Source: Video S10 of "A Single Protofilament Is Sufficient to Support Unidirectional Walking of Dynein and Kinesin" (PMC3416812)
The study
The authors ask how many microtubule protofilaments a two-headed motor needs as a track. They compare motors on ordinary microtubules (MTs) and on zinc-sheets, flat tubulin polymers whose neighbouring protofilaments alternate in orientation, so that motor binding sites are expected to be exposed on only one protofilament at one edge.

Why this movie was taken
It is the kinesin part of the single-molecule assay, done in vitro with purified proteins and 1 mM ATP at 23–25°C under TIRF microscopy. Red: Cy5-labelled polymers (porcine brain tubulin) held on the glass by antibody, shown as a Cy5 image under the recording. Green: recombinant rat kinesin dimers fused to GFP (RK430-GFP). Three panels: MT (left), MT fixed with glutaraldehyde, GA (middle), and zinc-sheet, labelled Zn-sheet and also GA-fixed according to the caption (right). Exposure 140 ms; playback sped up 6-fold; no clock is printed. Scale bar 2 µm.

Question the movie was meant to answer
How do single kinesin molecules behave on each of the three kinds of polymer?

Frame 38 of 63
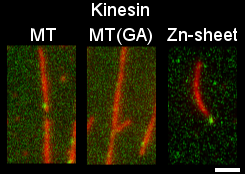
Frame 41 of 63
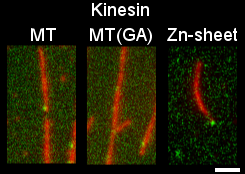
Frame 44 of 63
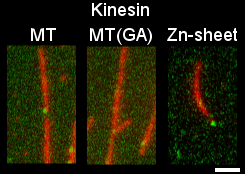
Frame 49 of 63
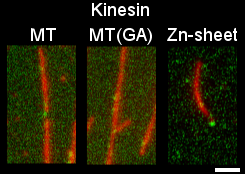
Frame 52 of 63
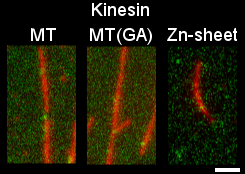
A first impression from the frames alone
Kinesin waits about 1.3 s at the end of the sheet before its signal disappears. The frames show the GFP spot walking at about 0.8 µm/s, slowing at the tip, and staying put for about 9-10 frames before vanishing by frame 52. At its earlier pace it would have gone about 1 µm in that time. Kinesin-1 is generally expected to leave a track end quickly, because the bound head can release once it has hydrolysed ATP and its partner finds no site. Inference: with only one exposed row, the motor has neither a forward nor a sideways site, so the dwell may show how long one head or a two-head-bound state survives without a next step. Adhesion to glass or antibody, a defect, or bleaching as the final event are rivals.

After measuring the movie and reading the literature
A kinesin lingers at its track's end
In the only case this movie offers, one bright kinesin spot ran about 4 µm along a flat tubulin sheet, stopped at its visible tip for about ten frames (probably 1 to 2 seconds) and vanished abruptly, but one event cannot tell a true wait at the end of the track from sticking or from a small cluster of motors.

What could not be tested comes first. One kinesin run reaches a sheet tip in this movie (1 of 1 stopped); no kinesin is seen arriving at a free microtubule end, ATP and laser power were not varied, GFPs were not counted, and the frame interval is not given. The cause of the wait is therefore open.

The observation itself is real. A spot lands at frame 3-4, walks about 4.2 µm at 116 nm per frame, slows modestly, and stops near frame 40 at arc position 6.04 µm, where the red signal of the sheet falls to half (colour registration unmeasured). Along the track it then moves -2 nm per frame until the signal goes at frame 50-51; sideways it drifts about 70 nm. The file is smoothed over about three frames, and the apparent fade matches one abrupt loss blurred by that filter. The dwell of about 10.5 frames is 1.5 s at the stated exposure, but sheet MSD points are spaced differently from those of microtubules, so 1 to 2 s is safer.

A stop right at the edge points to the end, or something at the end. Against a clean single-molecule wait: the spot is 1.2-3 times brighter than static spots in the panel, its run is over seven times the published mean and, at 140 ms, its speed twice the mean, so it may hold several motors. The same tip held a dimmer spot in frames 16-22 that had not walked there. Spots on glass stay for longer than this dwell, and one on a fixed microtubule stayed at an internal site for over 30 frames. Brightness makes release somewhat more likely than bleaching, but two static spots are nearly as bright, so this is weak.

The source paper does not measure sheet-end dwell. Fig 3A has an uncommented static line near one end of the kinesin sheet kymograph, and the text reports immobile kinesin at macrotube tips. In the literature, nearly the same rat kinesin-1 construct has end residence at or below 0.46 s on microtubules, and kinesin-5 waits about 7 s, with the same head-state models already proposed. What remains new is one longer dwell on a fixed, supposedly one-row track: an anecdote of a known kind. Many dim, single runs with fixed microtubule-end controls would be needed to make it a finding.

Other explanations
Not mutually exclusive. 
1. Sticky site at the tip: glass, antibody or damaged tubulin (about 20%). For: a dimmer spot sat within about a pixel of this place in frames 16-22 with no run leading to it; glass spots last 23-34 frames, longer than this dwell. Against: that spot could itself be a motor held at the end; surface passivated. 
2. Several motors in one spot, lengthening the dwell (about 40% as contributor). For: flux, run length, speed. Against: two static spots are nearly as bright and flux varies along the run. 
3. Cross-link, tear or break near the tip (about 15%). For: authors report tears and breaks; red dip at 5.5 µm; on one GA-fixed MT a dim signal moved ~0.6 µm and a brighter one then stayed at an internal site for over 30 frames, though this may be two different molecules. Against: the spot crossed the red dip without stopping. 
4. Bleaching as the final event (about 20%). Fits a one-step loss if one GFP was active. 
5. Contaminating MT-like track (about 10%). For: long, fast run. Against: the authors' controls. 
6. Smoothing or drift artefact (under 3%): smoothing spans ~3 frames, static spots stay put.

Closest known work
Nearest: PMC6899999 (passages opened): nearly the same motor, rat rkin430-GFP at 1 mM ATP; end residence at or below 0.46 ± 0.01 s (n=273), 2.7 frames/s, GMPCPP MTs. Same: kinesin-1 time at track ends. Differs, and what is left as new: one longer dwell (1.05-2.1 s, about 2-5 times) on a GA-fixed sheet. If their dwells were exponential, a dwell of at least 1.5 s would have about 4% chance, 1.05 s about 10% (inference).
PMC4600729 (opened): dimeric kinesin-5 waits ~7 s at MT plus ends; it already sets out one-head, two-head and futile-cycle models.
PMC6783262 (passages opened): kinesin-1 pauses, stalls or detaches at obstacles.
PMC5347089 (passages opened): kinesin-1 detaches early, with no preferential pausing, at annealed defects; 7 of 61 paused (at least 3 s) anywhere.
PMC6139881 (passages opened): knows of no extended tip binding by kinesin-1.

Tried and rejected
Abrupt stop blurred by smoothing alone: leaves residuals, so some slowing is real. MT gap as an end control: a spot passes through at 62-84 nm/frame against 85-90 before, so it is not a free end. First tracker locked on to background and was discarded; the 2D tracker for MT and GA panels wandered and was replaced by kymograph ridges. S9 as control: dynein, and its sheet line was only roughly placed. Saturation: at most one pixel at or above 250 in the frames checked.

